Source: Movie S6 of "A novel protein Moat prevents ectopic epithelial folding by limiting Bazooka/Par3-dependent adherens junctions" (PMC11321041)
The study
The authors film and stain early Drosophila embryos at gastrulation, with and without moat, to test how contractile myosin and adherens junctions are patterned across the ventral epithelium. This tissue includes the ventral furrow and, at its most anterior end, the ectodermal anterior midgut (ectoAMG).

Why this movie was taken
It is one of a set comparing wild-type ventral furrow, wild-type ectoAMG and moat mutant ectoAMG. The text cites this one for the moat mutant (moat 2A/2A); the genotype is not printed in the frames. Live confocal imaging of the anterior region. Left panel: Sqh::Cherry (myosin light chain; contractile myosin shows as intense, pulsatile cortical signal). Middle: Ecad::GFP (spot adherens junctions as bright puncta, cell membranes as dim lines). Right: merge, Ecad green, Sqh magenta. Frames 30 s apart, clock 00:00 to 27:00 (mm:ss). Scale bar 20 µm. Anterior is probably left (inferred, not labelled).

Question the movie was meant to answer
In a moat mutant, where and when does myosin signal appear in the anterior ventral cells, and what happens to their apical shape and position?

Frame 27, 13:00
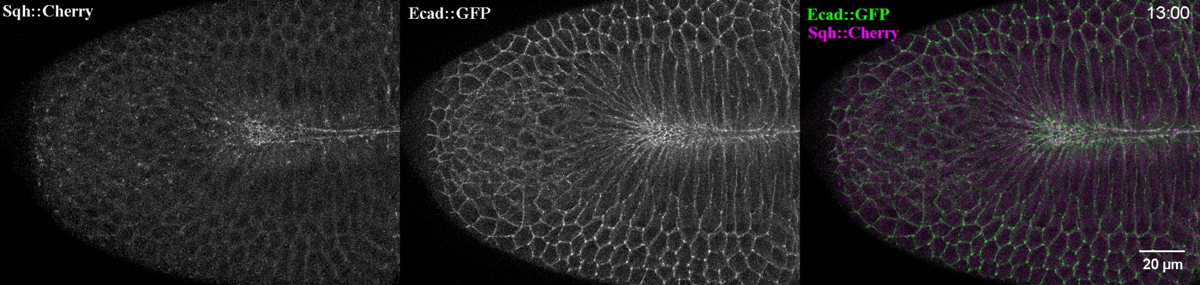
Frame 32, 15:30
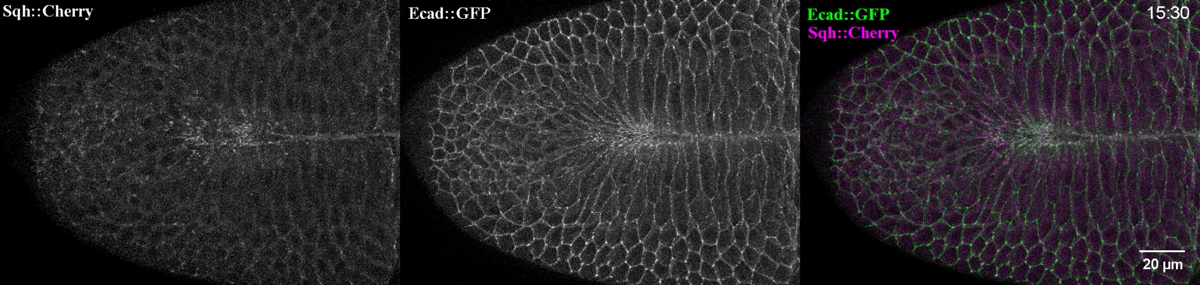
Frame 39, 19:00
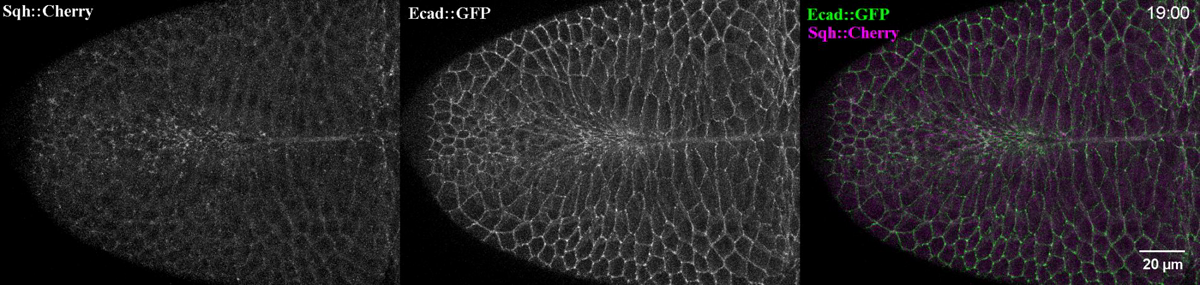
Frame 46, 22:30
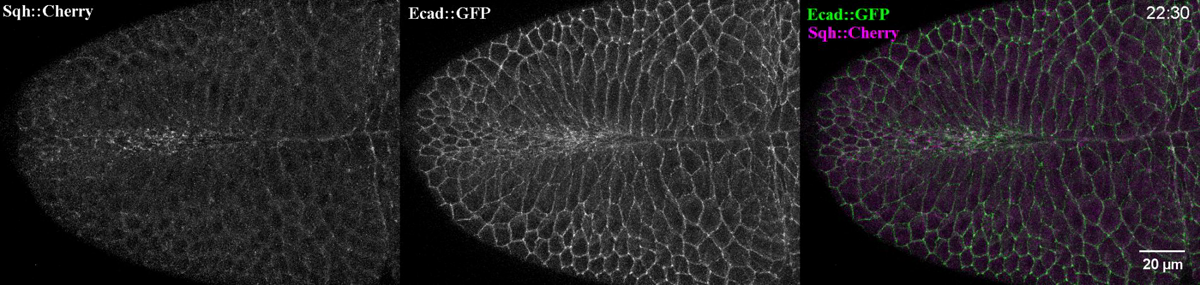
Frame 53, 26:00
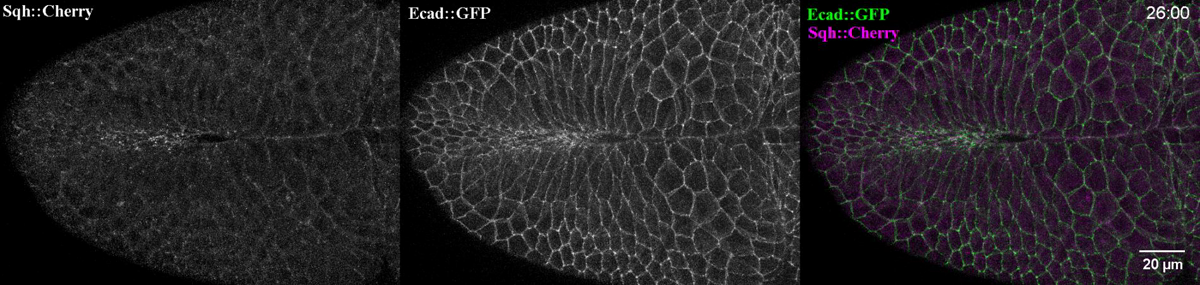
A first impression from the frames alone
Sqh leads and E-cadherin crowding lags along the advancing front. Seen: in the merge, the back of the cluster is dominated by crowded E-cadherin, while the most prominent Sqh clumps lie farther forward among cells whose E-cadherin is still near the level of lateral cells. E-cadherin brightens along the streak only later (by about 22:30). Inference: myosin may be recruited first and then gather or strengthen junctions. This bears on cause, because a simple model in which retained junctions allow myosin predicts strong junctions ahead of myosin. Sinking of Sqh-rich apices at the back of the cluster could also produce the offset.

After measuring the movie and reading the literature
Myosin rises before cadherin in spreading fold
In one moat mutant fly embryo, where an abnormal fold spreads toward the head, overall myosin signal in patches at the fold's border rose about one and a half minutes before overall E-cadherin signal, but the lag was shorter for cadherin spots and weak farther forward.

In a moat mutant the ventral furrow does not stop where it should; the fold spreads forward into tissue that normally stays on the surface. The first reader thought myosin ran ahead of E-cadherin at that front. The decisive tests, single cells in the original z-stacks, more embryos and myosin inhibition, could not be run here, so what follows is order in one flattened movie.

The pattern is visible: myosin-rich, cadherin-poor clumps sit ahead of a cadherin-rich cluster at frames 29-37. The striking distance between brightest myosin and brightest cadherin, about 16 µm, is not robust, because it disappears when a narrower midline band is measured. The front itself leads by a few micrometres at frames 35-44, with mixed values at frames 29-32.

Because cells move, tissue patches were followed. Just ahead of the original furrow, mean cadherin half-rise followed myosin in about 57 of 63 patches, by a median of 3.3 frames or 1.6 minutes. Mock signals with noise or altered contrast did not reproduce this. But cadherin spots, the better proxy for junctions, trailed by only 1.4 frames (about 48 of 63 patches), and cross-correlation gave about 1 frame. Farther forward the mean lag was 0.6-1.0 frame and spots showed none.

The wild-type furrow movie shows little lag in mean signal, but its spot lag reaches 0.7 frame and overlaps the mutant's, and the movie starts after both signals have begun to rise. The wild-type contrast is therefore suggestive only. Part of the visible offset is probably cells at the back losing myosin as they sink, as wild-type cells do, though only one of three posterior mutant bands showed a long gap.

The paper shows this movie at two times without timing. It says that furrow junctions form in response to myosin, and a review says the same of fly and worm gastrulation. This is a new setting for a known relation. It fits slightly awkwardly with the model in Figure 9, which gives mutant ectoAMG few myosin-dependent junctions, but the long-lag patches may not be ectoAMG, and retained junctions could still permit the fold.

Crowding of shrinking apices and cell tilt remain live alternatives. Segmented cells in the z-stacks, with the paper's own puncta threshold, would decide; if spot cadherin rises with myosin there, the lag is crowding or projection.

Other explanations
Not exclusive.
Crowding as the whole E-cad rise (about 40%): half of the flow-estimated area loss comes before both signals (Sqh 3.2 frames later, E-cad 6.5), and the weaker spot lag fits crowding. Against: crowding alone should lift both channels together.
Projection or tilt (about 30%): medial Sqh and junctions lie at different depths. Methods give a 37 µm stack, 1 µm steps, but not how the movie was flattened. Only z-stacks can settle it. Weakly against: the wild-type furrow shows little mean-signal lag.
Sinking apices explaining everything (about 10%): does not explain earlier Sqh rise in tissue still at the surface.
Noise, contrast setting or tracking error (about 10%): noise and contrast tested; tracking used E-cad only and was not checked against hand-tracked cells.
Cell identity contributes (about 40%): the long-lag patches may be Gt-positive cells between ectoAMG and furrow; fate is unmarked.
Junctions first in the border patches (about 10%): about 6 of 63 by mean intensity, about 15 of 63 by spots.

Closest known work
Nearest opened: PMC11321041 (source). Same: furrow cells regain junctions in a myosin-dependent way and the junction gradient follows myosin. Left as new: the order and approximate lag at the ectopic front of a moat mutant, in one embryo.
PMC7054018 (review, opened at passages). Same: contractility promotes apical accumulation of junction proteins in fly and worm gastrulation; ROCK inhibition lowers spot-junction E-cad within 1 min. Differs: normal mesoderm, and the passages read give no lag at a moving front.
PMC4738385 (Weng and Wieschaus 2016; tried, not in the open collection): known only through citations, and may already hold this timing for normal mesoderm.
PMC6258672 (abstract only): stress and E-cad in axis elongation, different tissue.
PMC5264015 (abstract only): mechanical triggering of medio-apical Myo-II; bears on myosin, not cadherin.

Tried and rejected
Fixed-position fronts in S5: no front there. Fixed 1.3x and 1.5x thresholds: direction depends on channel contrast; E-cad is later in the mutant border and in the mutant furrow, and mixed in wild type. The ~16 µm peak separation as a robust number: rejected, it vanishes in a narrow band. E-cad puncta ratio moat 0.72 versus S5 1.05: rejected, S5 is a later stage. Saturation: does not explain it. Puncta height as proof of junction strengthening: rejected, few tracks and lateral puncta rise too.

